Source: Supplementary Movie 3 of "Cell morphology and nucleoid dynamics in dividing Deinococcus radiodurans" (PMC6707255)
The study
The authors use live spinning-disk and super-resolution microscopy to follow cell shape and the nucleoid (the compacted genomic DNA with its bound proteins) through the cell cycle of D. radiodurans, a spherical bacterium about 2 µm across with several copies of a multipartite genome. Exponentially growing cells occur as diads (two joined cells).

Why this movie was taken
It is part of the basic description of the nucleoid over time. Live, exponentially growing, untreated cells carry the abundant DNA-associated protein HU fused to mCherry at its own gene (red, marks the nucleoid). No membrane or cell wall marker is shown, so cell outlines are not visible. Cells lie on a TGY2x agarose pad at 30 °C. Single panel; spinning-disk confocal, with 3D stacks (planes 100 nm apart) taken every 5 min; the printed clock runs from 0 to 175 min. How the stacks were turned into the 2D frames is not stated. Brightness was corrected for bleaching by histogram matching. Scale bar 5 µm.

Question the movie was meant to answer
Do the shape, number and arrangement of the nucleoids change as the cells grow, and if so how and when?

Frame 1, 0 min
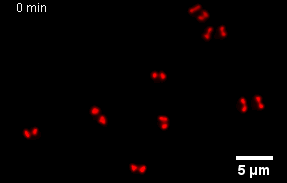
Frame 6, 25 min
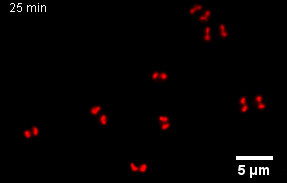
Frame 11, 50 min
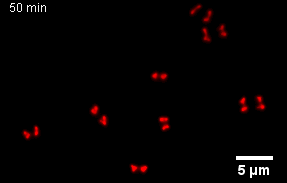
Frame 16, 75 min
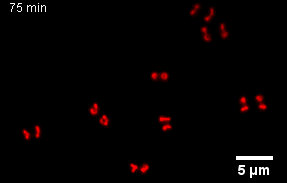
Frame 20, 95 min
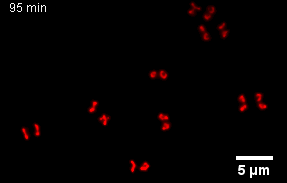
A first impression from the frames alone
The whole unsynchronised population drifts from thick, smooth nucleoids to thin, open, branched ones, and no clear return is seen. Frames: early nucleoids are thick, smooth blobs or dumbbells. After about 95-120 min nearly every nucleoid is a thinner ring, arc, fork or cross, whatever its stage at the start. The newly separated right-hand daughters also stay open and do not become smooth compact bodies. Established: these cells were at mixed stages at 0 min, so a steady-state population should keep a similar mix of shapes. Inference: a common time-dependent influence may add to the cell cycle, such as adaptation to the pad, light dose, a changed amount of bound HU-mCherry, or altered display contrast from bleaching and histogram matching. This matters because part of the apparent sequence from compact to open could be time on the pad rather than cell-cycle stage.

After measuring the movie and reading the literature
Bacterial DNA bodies open during one long film
In one film of dividing Deinococcus the compact DNA bodies of all 14 tracked nucleoids become more open over three hours, which the normal cell cycle in a small, slowly dividing sample can explain, while much of the apparent thinning cannot be told apart from the picture becoming sharper.

The clean test, fields first exposed at different times with a septum marker, cannot be run on these files. What can be said is this.

The nucleoids do open. All 14 tracked nucleoids in seven pairs are more indented at the end than at the start (hull solidity 0.95 to 0.68), and all 14 remain so when late frames are blurred until their edges are no sharper than the early ones. They open at their own times, from 60 to 160 min. The right-hand daughters did not simply stay open: all four lobes were compact until about 75-100 min and then became rings and arcs.

The thinning is less secure. Strands narrow from 0.51 to 0.36 µm in 14 of 14, but edges sharpen in 14 of 14 as well. At matched sharpness the fall is 0.51 to 0.49 µm and only 9 of 14 are narrower (10 of 14 with a second mask). In three of eight groups width first rises. The Syto9 movie narrows in 5 of 5 groups, modestly after matching, but does not become more open, its cells being open from the first frame.

Is time on the pad adding to stage? One comparison says so: at 25-45 min after their own separation, 8 of 8 top daughters are more indented than all 4 right daughters, 7 of 8 at matched blur. Just after separation it is only 6 of 8, and 2 of 8 with blur. It also depends on where separation is set: the right-hand necks stay partly filled until about 135 min, and a stricter threshold would leave both sets open after separation. Sisters part slowly at first in 7 of 7 pairs, but Nile Red cells show no growth lag.

I therefore settle on the ordinary cell cycle, seen in a small field that began mostly compact and cycled slowly, with images that sharpen over time (about 0.6). Slow cycling is inferred: by 175 min none of four right daughters has divided again and central top shows no clear rod, although the paper gives 134 min for a cycle and 76 min to the rod phase. Why the images sharpen, and whether light slows the cells, is untested.

The paper describes this order of shapes and drew its HU-mCherry array from this movie; I found no plot against time on the pad. In B. subtilis, pads and blue light are known to slow or stop growth. What remains is a caution about reading strand width from long films.

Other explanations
1. GROWTH STATE OR RECOVERY ON THE PAD adds to stage. For: the daughter comparison above; in 7 of 7 pairs sisters separate slowly at 0-45 min (1.5-6.9 nm/min) and faster at 50-105 min (4.7-9.1). Against: the comparison rests on 2 right mothers and 4 top mothers and on the neck threshold: right necks stay at 0.29-0.39 until 105 min and pass 0.2 only about 135 min, so with a stricter threshold those lobes were not yet separate and both sets are open after separation (inference from it). Separation speed changes with stage, and in 2 of 7 pairs (left-of-centre, right R) it did not stay higher after 110 min. Movie 1 shows no lag: area doubling 133, 134, 143 min. 0.3.

2. SHARPNESS ALONE. For: removes most of the thinning. Against: 14 of 14 still more indented at matched blur. 0.05 for opening; 0.6 as main source of thinning.

3. BLEACHING AND HISTOGRAM MATCHING. Against: near-saturated pixel count steady at 76-86 in the 12 frames sampled; Movie 2, not stated to be matched, narrows in 5 of 5. Lit area does rise in all groups, so it may affect areas. 0.05.

4. LIGHT DOSE. Movie 5 dims to 0.59 without narrowing, but only over 10 min. Slow cycling would fit. Untested over hours. 0.15.

5. HU-mCherry TAG OR AMOUNT. For: opening is seen only in the tagged movie. Against: narrowing without the tag. The different starting mix prevents a clean test. 0.1.

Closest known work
PMC6707255 (source, opened): same shapes in the same order, assigned to cell-cycle phase. Left over: the whole-field trend, slow cycling in this movie, and the sharpness gain.
PMC7193368 (opened in part): nearest known effect of imaging conditions. B. subtilis doubling slows from about 93 min in culture to 180 min on minimal agarose pads, and 445 nm light stops growth within minutes while 514 nm does not. Same: mounting and light alter cycling. Differs: other organism, rich pad here, no nucleoid-width time course in the part read.
Abstracts only, not opened: PMC4488752 (drugs change E. coli nucleoid spread), PMC7298701 (stationary-phase E. coli; 34), PMC11758949 (UV and D. radiodurans chromosome contacts; 27), PMC1079854 (ring-like nucleoids; 27).

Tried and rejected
A check: boxes offset by panel headers, main-movie numbers discarded. A check: constant-area mask and its blur test exaggerate thinning as bodies grow; replaced by a check. A check: crop cut the diad off, unused. A check: one rod thins 0.53 > 0.43-0.45 µm, but it also lengthens (1.84 > 1.98 µm), is noisy, and sharpening can explain it; not used as support. Daughters at fixed separation times (8 of 8 at 25-45 and 55-80 min) were repeated with each mother's own time and matched blur, which weakened width (2 of 8 and 1 of 6) more than indentation (7 of 8 and 5 of 6). Failure to return by 175 min is weak evidence with so few mothers and slow cycling.

